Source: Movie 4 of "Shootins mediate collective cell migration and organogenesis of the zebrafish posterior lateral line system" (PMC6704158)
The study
The authors make zebrafish carrying mutations in shootin1, shootin3 or both, and compare the developing posterior lateral line with that of controls. The posterior lateral line primordium (PLLP) is the group of cells from which this sensory system of the trunk and tail originates. Shootin1 was already known as a protein linking actin flow to adhesion in nerve growth cones.

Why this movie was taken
It is the wild-type control for matching films of the mutants. A living embryo carries SAIGFF213A;UAS:GFP, a transgenic combination that the paper uses to show the PLLP in green. Other structures in the field are also green; the paper does not name them. Single panel, one fluorescence channel, no printed clock, labels or scale bar. Filming runs from about 32 to 38 h post-fertilization, one image every 20 min. The pixel scale is not given.

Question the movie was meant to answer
In a control embryo, how does the GFP-labelled primordium behave over these hours, in position, shape and pace?

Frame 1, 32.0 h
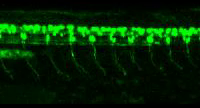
The posterior lateral line primordium is a cohesive group of epithelial cells that travels down the flank just under the skin, dropping off clusters that become neuromasts, the organs that sense water flow. In other studies, its cells follow the chemokine Cxcl12a along the horizontal myoseptum: Cxcr4b drives directed movement, while Cxcr7b at the rear removes ligand, so the group makes its own gradient. Wnt signalling in the leading region and FGF signalling behind it organise proliferation and rosette formation. Moving as a unit requires actin-driven force to be coupled to adhesion, a plausible role for shootins given shootin1's work in growth cones. This control sets the normal pace and shape against which the mutants will be judged.

At 32 h the primordium is entering the filmed stretch of trunk. Its leading part forms a compact, continuous GFP-positive band below the spinal cord, with no detached cells ahead; its rear is still out of view. Migration direction is not yet shown, but the tip presumably faces the tail. The much brighter cells above are probably spinal neurons, and the ventral ones appear to send motor axons out once per segment. These repeated axons provide a body-fixed ruler: the tip lies between two of them, with several segments ahead.

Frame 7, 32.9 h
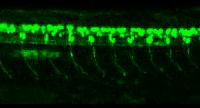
The primordium is migrating tailward as one cohesive group. Its tip has passed one motor axon and gained a little over one segment, while the axons themselves barely shifted, so the cells are moving rather than the embryo drifting. The two advances in this interval are similar in size, which suggests a steady pace. The unchanged position at the end looks like a repeated exposure, so it is not evidence of a pause.

The rear has now come into view, showing a primordium about two segments long, with a faint, tapering trailing end. No separate cluster has been left behind. Leader and follower cells are therefore keeping pace, as expected if traction is passed through cell-cell adhesions, although neither force nor adhesion is visible here. The GFP now forms brighter patches with a dark gap between them. These could be rosettes or proto-neuromasts, but uneven reporter expression would look the same at this resolution, and the gap does not show that the group is splitting.

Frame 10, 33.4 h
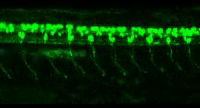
The primordium keeps travelling tailward at a near-steady pace, its tip crossing another motor axon and gaining a little over one segment to stop just short of the next. The axon it crosses keeps its course, which fits the group gliding in the superficial layer while the axon lies deeper, though a single view cannot prove the depth.

The main body's rear advances almost as far, so most followers keep up with the leaders. Any lengthening is slight and comparable to the blur. The dark gap seen earlier is shallower but has not been left behind: at 33.1 h a dip still lies about one segment behind the tip, and at 33.4 h a faint one sits at the same distance, although a crossing axon complicates it. A dip that travels with the cells fits a boundary between two subunits, perhaps proto-neuromasts, better than fixed tissue in front of them. It does not show that the group is splitting, and individual rosettes remain unresolved.

Faint GFP lingers behind the body. This may be trailing cells slowing before deposition, but no compact cluster has separated. A dim patch newly visible at the trunkward edge could be an earlier deposit or following lateral line tissue; one frame cannot decide.

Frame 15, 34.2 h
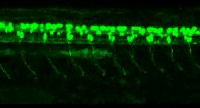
The primordium keeps migrating tailward as one connected group, but its rear is now lagging. The tip crosses another motor axon and gains a little over one segment, ending just short of the next. The rear of the main body gains somewhat less, so the group lengthens modestly and its trailing half thins to a taper, leaving the broadest part nearer the front. Probably followers are slowing ahead of deposition while leaders keep pulling, though rearrangement within the group would look similar. The dip between two brighter blocks of cells is still carried about one segment behind the tip, which strengthens the case for a travelling boundary between subunits. The unchanged position early in the interval again looks like a repeated exposure, not a pause.

The patch behind now reaches further into view, extending tailward more slowly than the primordium and joined to it by a faint strand. A newly deposited cluster still decelerating, with presumptive interneuromast cells between, would fit; a stationary, fully settled neuromast fits less well, unless its GFP is simply becoming easier to detect. The strand could also include lateral line axons, which follow the primordium in other studies.

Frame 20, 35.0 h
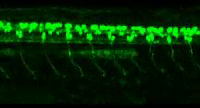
The primordium is stretching: its leaders keep their tailward pace while its trailing cells fall behind. The tip advances a little over one segment in two nearly equal steps, crossing two motor axons because it started just short of the first. The rear gains far less, so the connected group grows from about two and a half to roughly three segments, although its dim trailing edge is hard to place. Its brighter GFP now lies mainly in the front and middle, with a faint tail behind.

This strengthens the case that followers are slowing towards deposition. In other studies, trailing proto-neuromasts slow as chemokine-driven migration weakens at the rear, but no new cluster has separated here. Small bright patches within the body could be rosettes, though one coincides with a crossing axon.

The patch further trunkward has almost stopped relative to the axons, which now fits a deposited cluster coming to rest. The strand joining it to the primordium is barely detectable.

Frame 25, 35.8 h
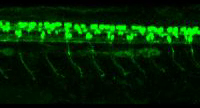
The primordium is leaving its rearmost cells behind: its leaders keep moving tailward while faint trailing material has nearly stopped. The tip gains a little over one segment and crosses another motor axon. The trailing material stays between the same axons, far dimmer than the moving body and joined only by a thin strand to a front body about two segments long. These are probably followers that have slowed and stay linked to the group. They could be presumptive interneuromast cells or the start of a small cluster, and the strand may include lateral line axons; nothing compact has yet separated.

The front body shows two clear blocks of GFP-positive cells with a darker notch between them. Both blocks and the notch advance together past the axons, which favours real units, such as rosette-bearing proto-neuromasts, over a crossing-axon effect. The notch is probably the boundary carried since the start of the film, but it now lies about 1.2 to 1.4 segments behind the tip rather than one, so the leading unit has probably lengthened. Individual rosettes remain unresolved.

The older patch further trunkward holds its place and looks more compact, as expected for a cluster settling into a neuromast.

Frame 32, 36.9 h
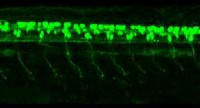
The primordium keeps its tailward pace while its trailing connection is drawn thinner. The tip crosses one motor axon and reaches the next, gaining roughly 1.7 segments over this longer interval. The rear of the main body follows, but a little less far, so the body again lengthens modestly.

The two GFP-positive blocks and the notch between them also advance past the axons, supporting real subunits within one travelling group, though they are blurrier by the end. The body's dimming is more likely focus or image quality than reporter loss.

Behind it, the faint trailing material stays among the same axons and now looks like a long strand rather than a rounded cluster. That favours presumptive interneuromast cells, lateral line axons or both over a discrete cluster here; in other studies, cells not built into rosettes are laid down as just such a continuous stream (PMC7688310). The older trunkward patch holds its place, as expected for a deposited cluster, so the leaders' advance no longer moves it.

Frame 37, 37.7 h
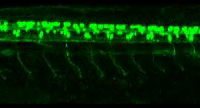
The primordium now appears to be depositing a cluster: its trailing block of GFP-positive cells is slowing while the leading block moves on. Over this interval the trailing block's rear gains only about half a segment, and the block ends as a compact, elongated group, roughly one segment long, between two motor axons. The rear of the leading block gains over a segment and most of that block has left view, so the tip's pace can no longer be measured. Tissue that was still continuous at 37.2 h now has a dark gap about 0.6 of a segment wide, opening near where the travelling notch would be. That supports the notch as a boundary between subunits, with the trailing unit now being shed.

Followers are probably losing directed migration and stretching their links to the leaders. The gap is not empty: its GFP is about as weak as the strand behind the block but brighter than this stretch of flank was before the primordium arrived, so thin cells probably still bridge it. Improved focus may exaggerate the trailing block's compactness. It has not yet been shown to stop, unlike the older trunkward cluster, which stays put.

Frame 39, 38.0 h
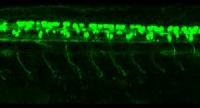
The trailing block of the primordium is still creeping tailward and is drawing itself together, so the cluster being deposited has not yet come to rest. Its rear edge gains about a third of a segment, while the motor axons and the older trunkward cluster barely shift, so the cells themselves are moving. Its front edge hardly advances, and the block shortens from about one segment to roughly 0.8, though a crossing axon makes the front edge hard to place. Its rear cells are thus probably gathering into the cluster, which as a whole moves much more slowly than the tip did earlier, at about 0.6 of a segment per exposure. Deposition therefore remains probable rather than shown.

The block's GFP is about as bright as before, so its cells are neither dispersing nor losing the reporter. Faint GFP still spans the gap ahead, consistent with thin cells linking it to the leading block, which has almost entirely left view; the gap can no longer be measured reliably.

Over the film, this control primordium advanced at a near-steady pace as a cohesive group, then lengthened as its followers lagged. That is probably the approach to deposition, and the mutants can be compared on both pace and stretching.

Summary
The posterior lateral line primordium is an epithelial group that migrates along the flank and leaves cell clusters behind. In other studies, Cxcl12a guides the group, chemokine uptake at the rear keeps it directional, and followers slow before deposition (PMC1847803, PMC7688310). None of these molecules is visible here.

At 32.0 h only the compact leading part was in view. By 33.4 h a cohesive body about two segments long was travelling tailward past nearly fixed motor axons. A dip in GFP about one segment behind the tip travelled with it, faint in some images. From 34.2 to 35.0 h the rear lagged and the body stretched to about three segments. By 35.8 h two blocks with a clear notch between them were advancing together, leaving faint cells behind. At 36.9 h these formed a thin strand, probably interneuromast cells, lateral line axons or both. By 37.7 h the trailing block had slowed and a dark gap had opened ahead of it. At 38.0 h it was shorter but its rear still crept, so deposition is probable but incomplete. A patch further trunkward had come nearly to rest by 35.0 h and was probably an earlier deposit.

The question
The control primordium moves at a near-steady pace tailward as one elongated group, then stretches as its followers lag. Its tip covers nearly eight segments between 32.0 and 36.9 h, about 0.6 per exposure. That is 1.6 segments per hour by the frame-derived times, or 1.8 if each new exposure is 20 min apart, close to a published 1.7 somites per hour (PMC1847803). The comparisons from 32.0 to 33.4, 35.0 and 36.9 h show this, and the apparent halts were repeated exposures.

The movie answers position and pace clearly until about 36.9 h, after which the tip leaves view. It answers shape partly, because the rear is initially hidden and later dim. The 37.7 and 38.0 h frames suggest deposition without completing it. One embryo without a scale bar gives neither variation nor absolute speed, and cannot show what shootins do.

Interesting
1. A dip travelled about one segment behind the tip from 32.6 to 35.0 h and about 1.2 to 1.5 segments behind from 35.3 to 36.9 h, and the later gap opened near it. The deposition boundary may therefore be set hours before separation, with the leading unit lengthening meanwhile. Confidence is moderate, since the dip is faint at 33.4 h and crossing axons sometimes overlap it. Membrane and ZO-1 labelling with cell tracking would test whether rosette borders predict it.

2. A fine oblique process below the spinal cord, above the second fully visible motor axon from the trunkward edge, is absent at 35.0 h, faint at 35.3 h, clear by 35.8 to 36.1 h and still there at 38.0 h. It could be a new motor branch or later-growing axon. Confidence is low to moderate: the other axons also sharpened at 35.8 h, but the process persisted when they blurred again. Z-stacks with sparse motor neuron labelling would show its origin and growth.

3. The ventral spinal cell clusters spread apart along the body by roughly 7% from 32.0 to 38.0 h, progressively, which could reflect trunk elongation. Confidence is moderate, since straightening or tilt could contribute. Three-dimensional measurement of somite boundaries would test this, and would show whether body growth affects absolute migration speed.

